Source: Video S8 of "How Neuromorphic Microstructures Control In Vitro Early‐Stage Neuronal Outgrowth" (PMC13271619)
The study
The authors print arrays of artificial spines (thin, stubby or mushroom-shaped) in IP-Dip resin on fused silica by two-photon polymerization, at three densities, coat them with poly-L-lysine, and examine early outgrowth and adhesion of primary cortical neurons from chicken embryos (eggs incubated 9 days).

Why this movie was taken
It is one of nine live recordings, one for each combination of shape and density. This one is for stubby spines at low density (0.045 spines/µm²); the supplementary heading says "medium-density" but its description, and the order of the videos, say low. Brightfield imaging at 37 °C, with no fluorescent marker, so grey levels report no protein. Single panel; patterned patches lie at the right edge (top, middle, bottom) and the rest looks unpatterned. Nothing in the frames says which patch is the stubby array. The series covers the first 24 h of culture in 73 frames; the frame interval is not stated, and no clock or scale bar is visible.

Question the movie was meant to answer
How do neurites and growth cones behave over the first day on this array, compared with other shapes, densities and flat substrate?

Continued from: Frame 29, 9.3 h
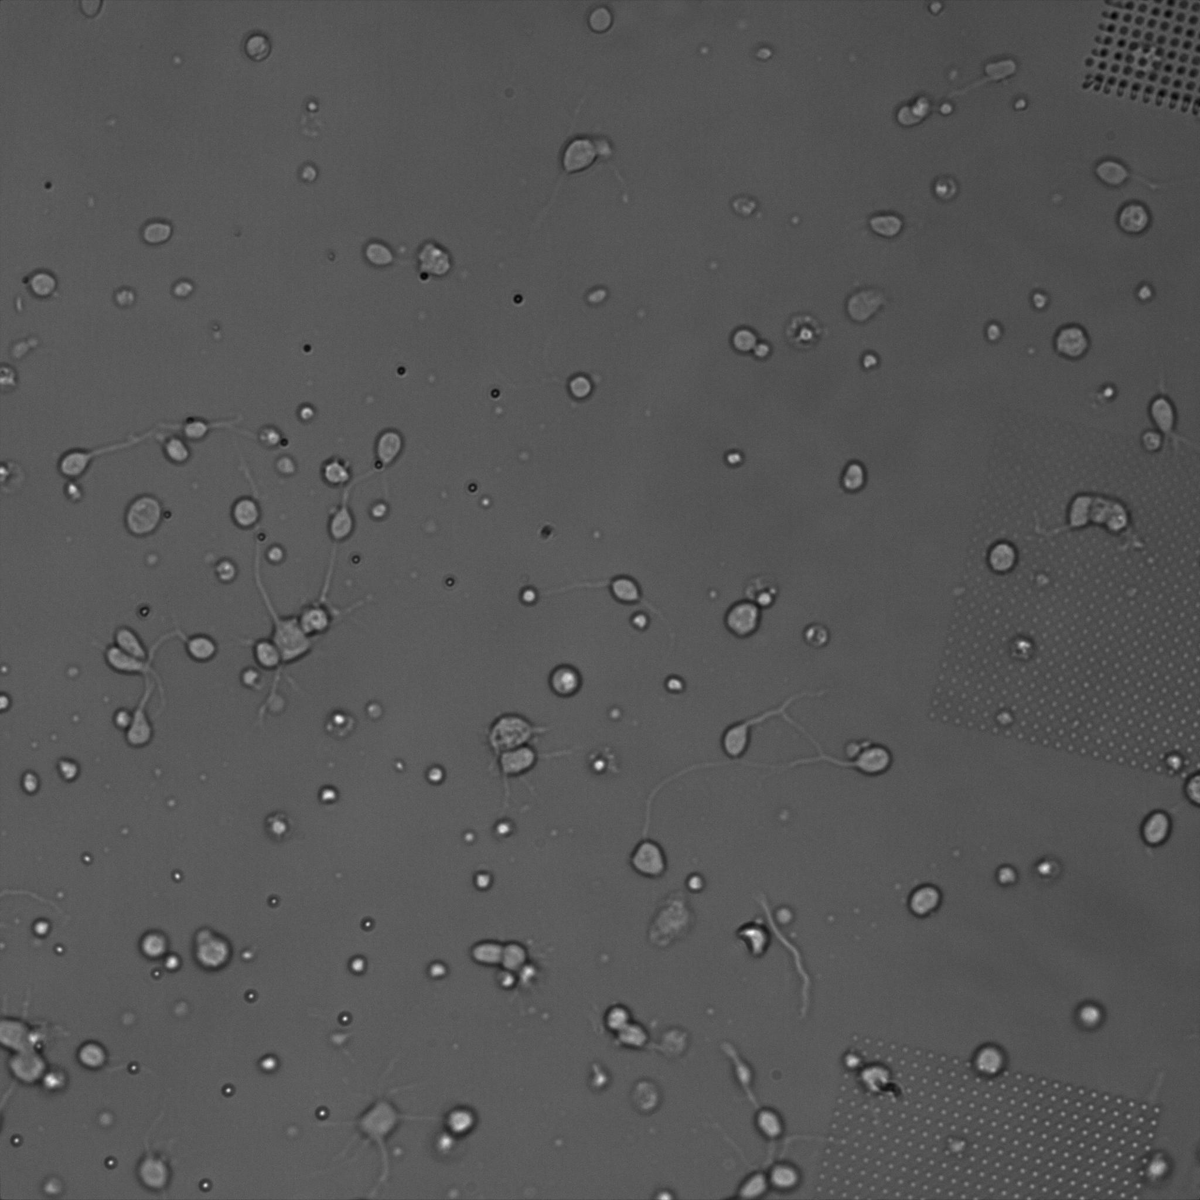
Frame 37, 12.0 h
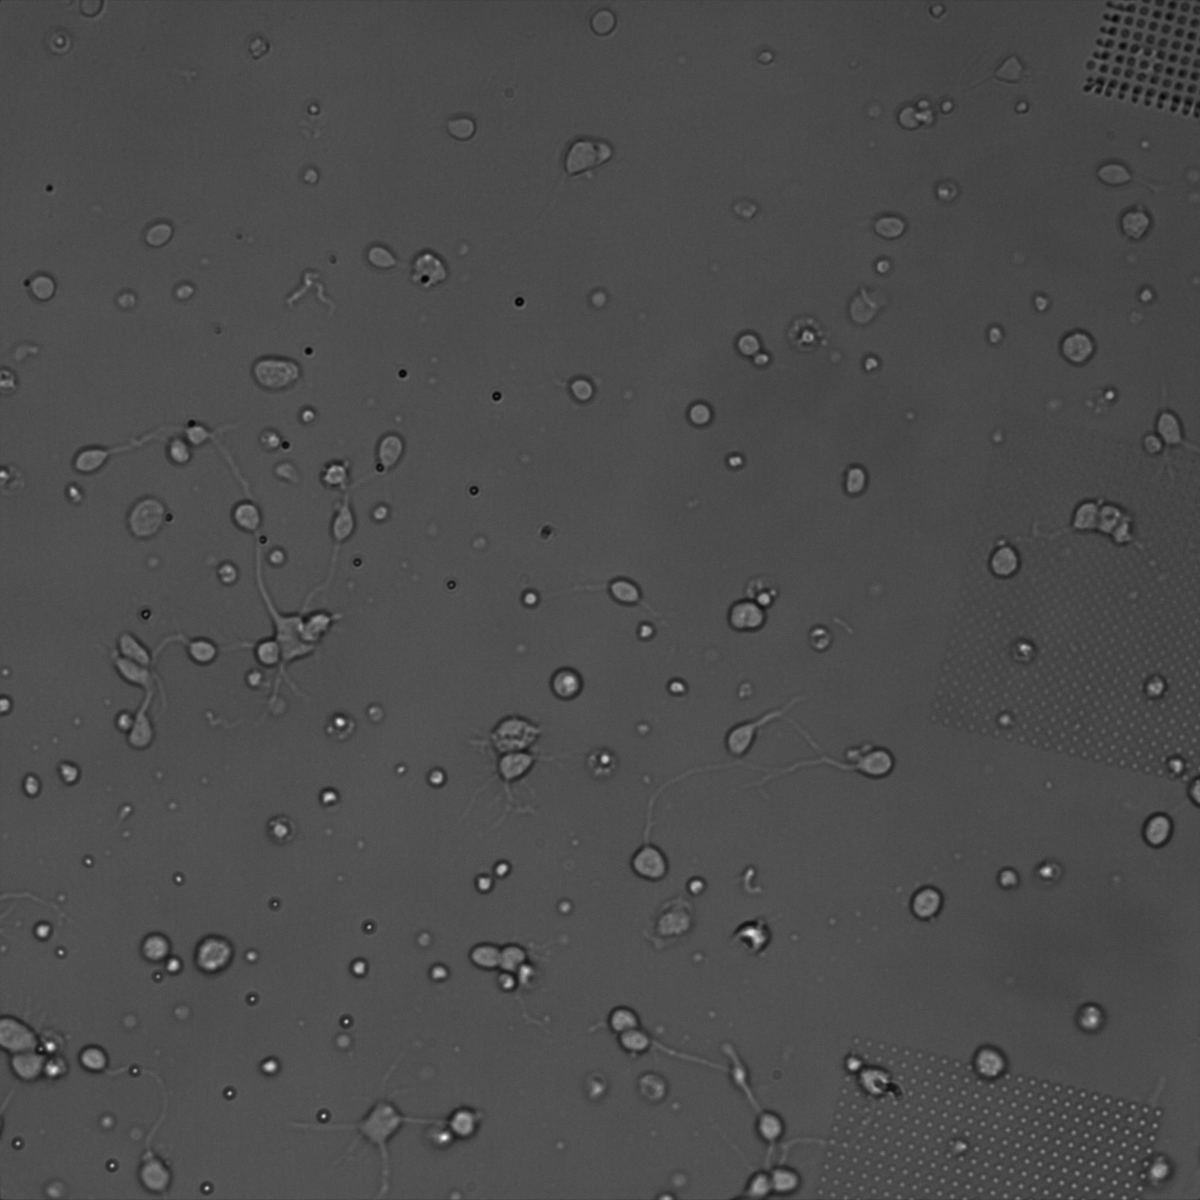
The neurons outside the dense patches are turning local probing into longer connections. A pair near the lower patch sends a process several soma diameters to the adjacent bipolar cell by 10.7 h. Far from the patches, two cells become linked by a long, curved neurite, and another curved neurite joins the teardrop neuron's group to a round cell by 10.0 h. The multipolar neuron's upward neurite, already touching that round cell, thickens markedly, probably as microtubules and cytoplasm fill a process that held, though tension could also straighten and sharpen it. At the same time the neuron begins to taper into it. Below the cluster, one cell of a touching pair grows a branched arbor.

Contacts mostly hold. Both central strands persist, while the right-hand neuron's lower branch regrows a forked end beyond its contact, so probing continues past an anchored point. The pear-shaped neuron loses its fine processes beside the small body.

On the middle patch, the pair keeps its thread while its other side becomes lobed and extends a process again by 10.7 h, later visible only as a fine strand. The array thus supports a persistent neurite alongside unstable probing, without evidence that spines steer either.

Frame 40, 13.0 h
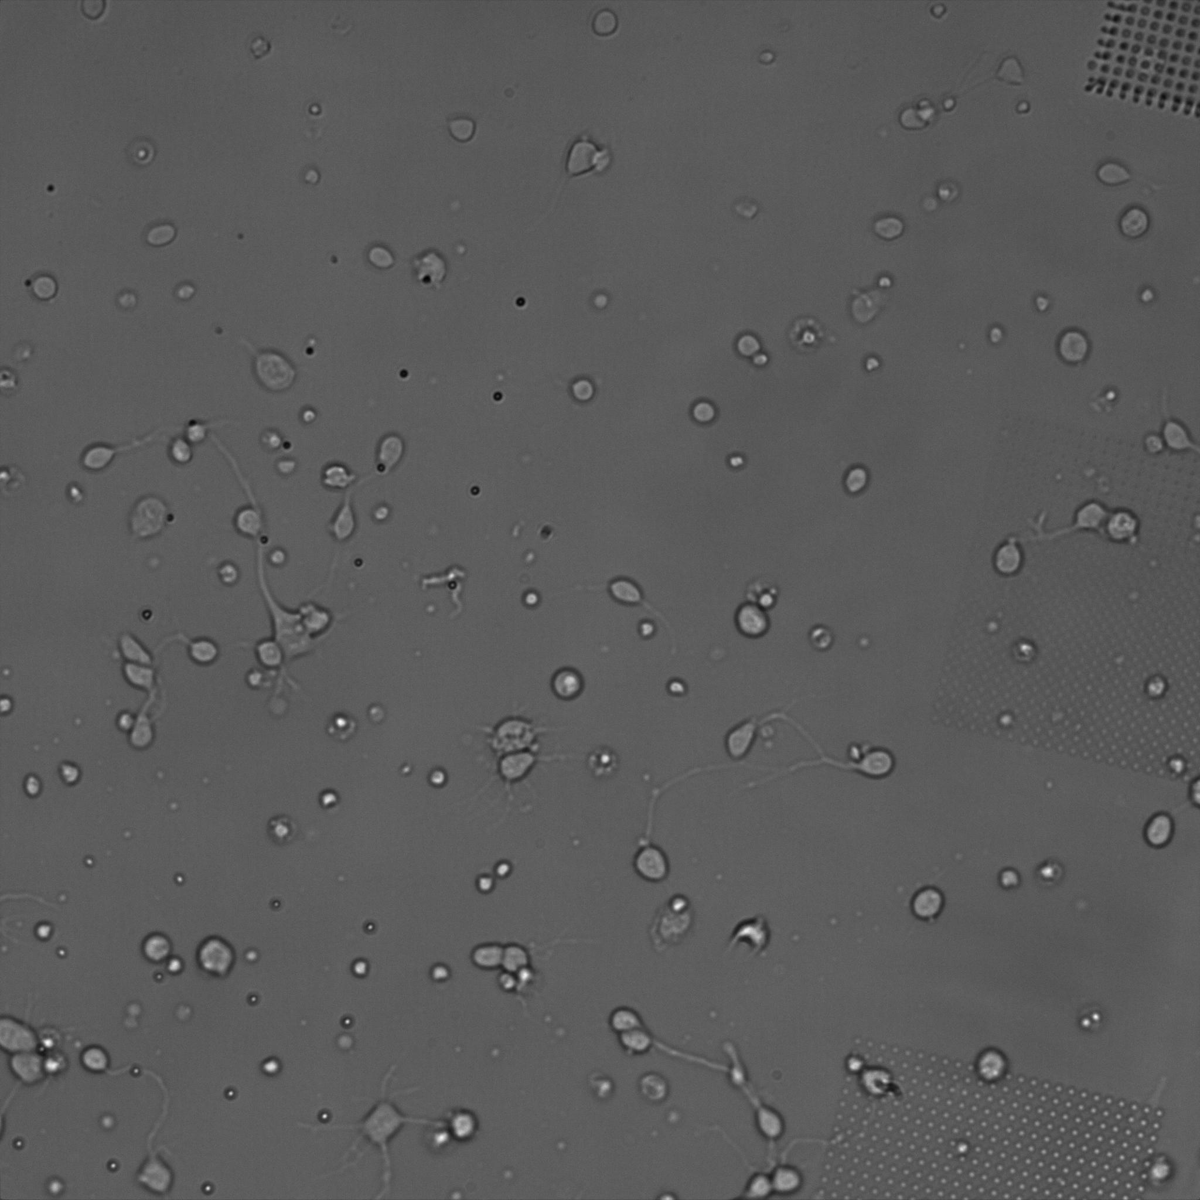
The paired neurons on the middle patch are strengthening and extending one neurite. From 12.3 h they separate into two clearer somata, and the neurite thickens and lengthens toward the round cell at the patch edge, reaching it by 12.7 h beside a small bump on that cell. My doubt about attraction to that cell was too strong, although chance contact remains possible and spine guidance is not shown. A forked twig stands off the neurite midway at 13.0 h; similar branched debris is drifting over the culture, so a side branch is not established. The border neuron loses its fine downward processes but keeps two others, with its soma drawn out along one, suggesting tension.

Outside the dense patches, a large oval cell that settled by 12.0 h sprouts a first thin process by 13.0 h. The multipolar neuron's base narrows further into its thick upward neurite. The spindle neuron's link to the multipolar cluster fades, and the branched arbor below the touching pair shrinks, so neither was fully stabilised. Both central strands remain. One round cell above the lower patch collapses into granules by 12.7 h, probably dying.

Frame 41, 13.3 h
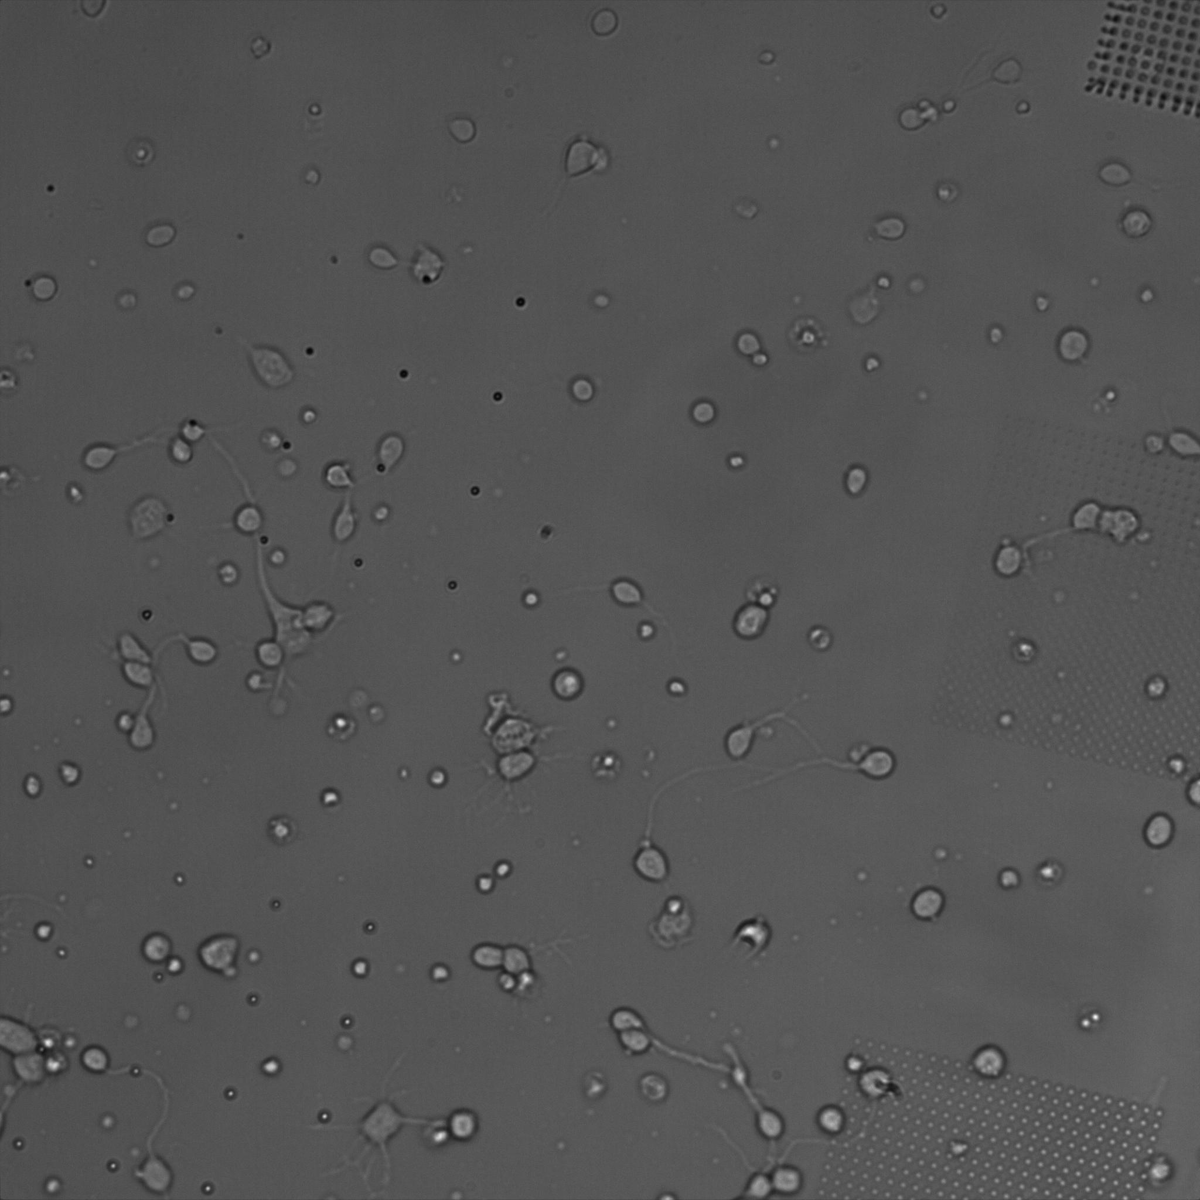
The paired neurons on the middle patch are holding their long neurite while remodelling elsewhere. It still meets the round cell at the patch edge, and the twig that stood off it is gone, favouring debris over a lost branch. A fine strand now passes below that cell. Meanwhile the farther soma of the pair broadens into several lobes, so cortical activity continues away from the contact; blebbing and spreading cannot be separated. The border neuron shifts away from the small round cell beside it and elongates along its leading process, suggesting its trailing attachment yielded to traction.

Outside the dense patches, the three small cells above the multipolar neuron stay linked, and the central strands persist. One large round cell near the bottom becomes angular, probably beginning to spread or bleb. The spiky cell above the branched arbor's pair gains a looped extension, but a branched free body nearby vanishes simultaneously, so this may be captured debris rather than outgrowth. A round cell settles beside the lower patch, and a thin process from the cell at that patch's corner now points toward it.

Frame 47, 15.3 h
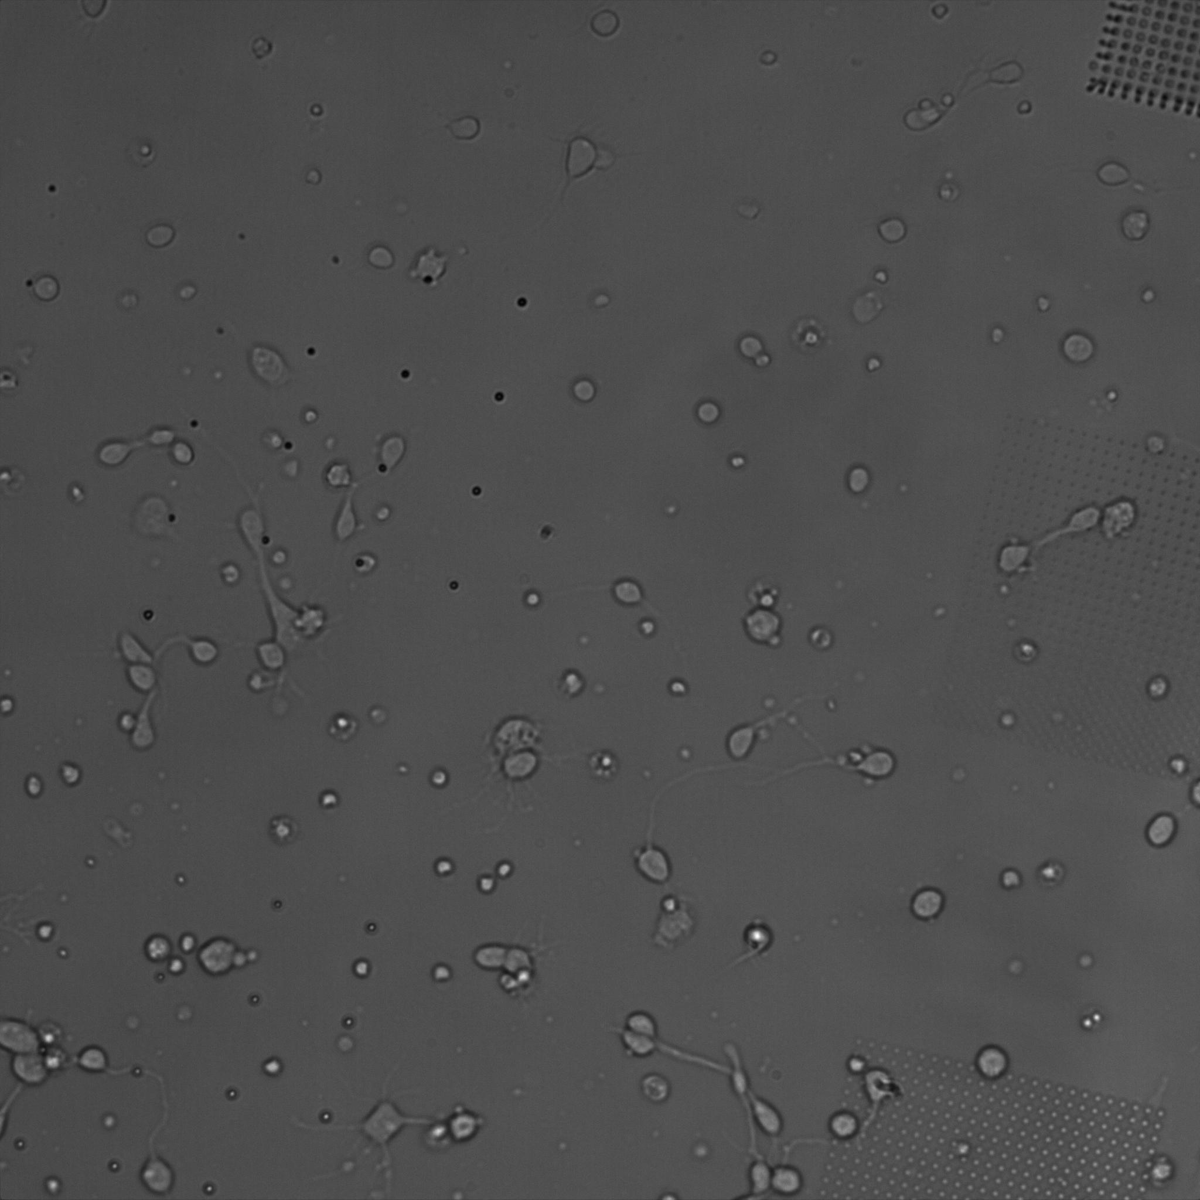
Neurons are now drawing their somata into or along established processes, as traction or cortical contraction could produce. At the middle patch's border, the neuron slides along its leading process and leaves the field by about 14 h, its trailing process stretched behind it, so it crawled out rather than detached. On the patch, the pair's nearer soma tapers into its neurite, which looks thicker and straighter, but does not yet move; its lobed partner sits apart and the contacted cell becomes angular. This suggests tension along the link, not spine guidance. At the lower patch, the corner cell's process now reaches the cell that settled beside it, and its soma tapers toward it.

Among the sparse dots, the multipolar neuron's body narrows into a cone on its thick upward neurite, while the round cell at the neurite's end becomes spindle-shaped. The cell beside its base turns knobbly, suggesting blebbing. Farther out, the teardrop neuron and its oval neighbour draw together as their link shortens. Near the upper patch, the cell pair and elongated neuron are joined by clearer processes.

The central upper strand thins and looks beaded, so that contact may be weakening; the lower strand holds. The looped extension detached by 13.7 h, supporting captured debris. A smooth round cell collapses by 15.3 h, probably dying.

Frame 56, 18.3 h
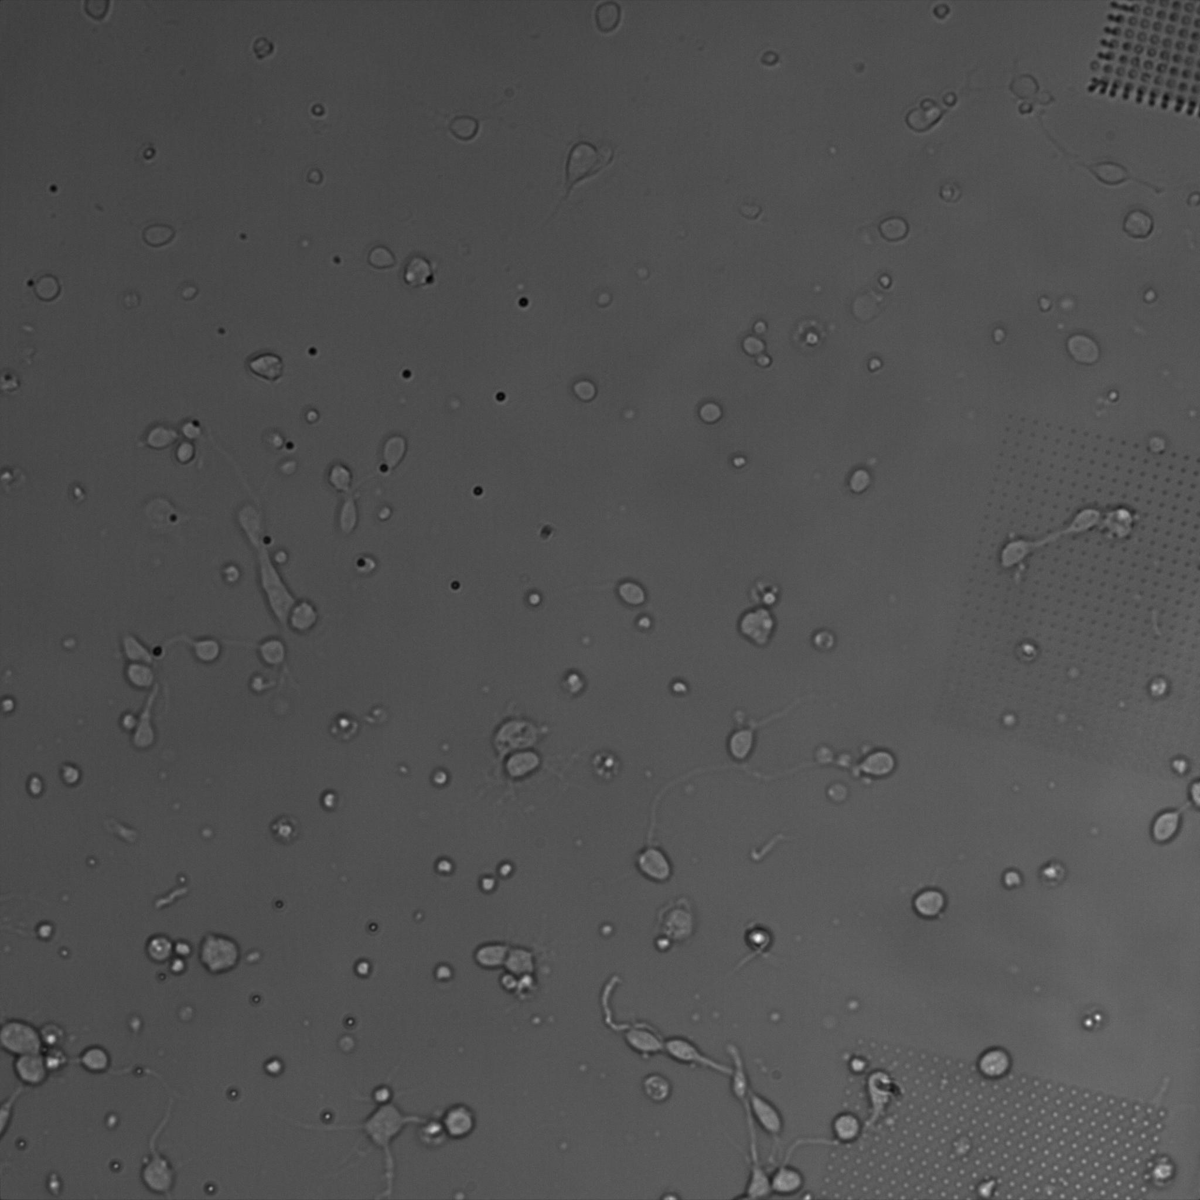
Neurons are now advancing their somata along established links, as traction or actomyosin pulling could produce. Among the sparse dots, the multipolar neuron leaves its base and moves about a soma diameter up its thick neurite toward the spindle cell, parting from the cell that had landed against it. The teardrop neuron closes about two soma diameters on its neighbours. Near the lower patch, two side-by-side somata line up as one moves along the pair's neurite. Beside another cell pair, a dark dot on the sparse lattice, possibly a printed spine, shifts more than a soma diameter toward their processes between 17.7 and 18.3 h while the other dots stay put. It may be a loosened spine being pulled in, but a loose particle is possible.

On the middle patch, the contacted cell tapers into the link but neither linked soma moves. The partner briefly smooths by 17.3 h, then becomes smaller and knobbly. Beside this patch, an oval cell's existing link to its neighbour thickens and its soma tapers.

Near the upper patch, the oval neuron's new process reaches the elongated neuron by 17.7 h; that neuron rounds up but stays linked to the cell pair. The central upper strand, beaded earlier, is gone by 17.7 h, while the lower one persists: selective retention within one neuron. Curled bodies come and go, so the hook on the lower pair is probably debris.

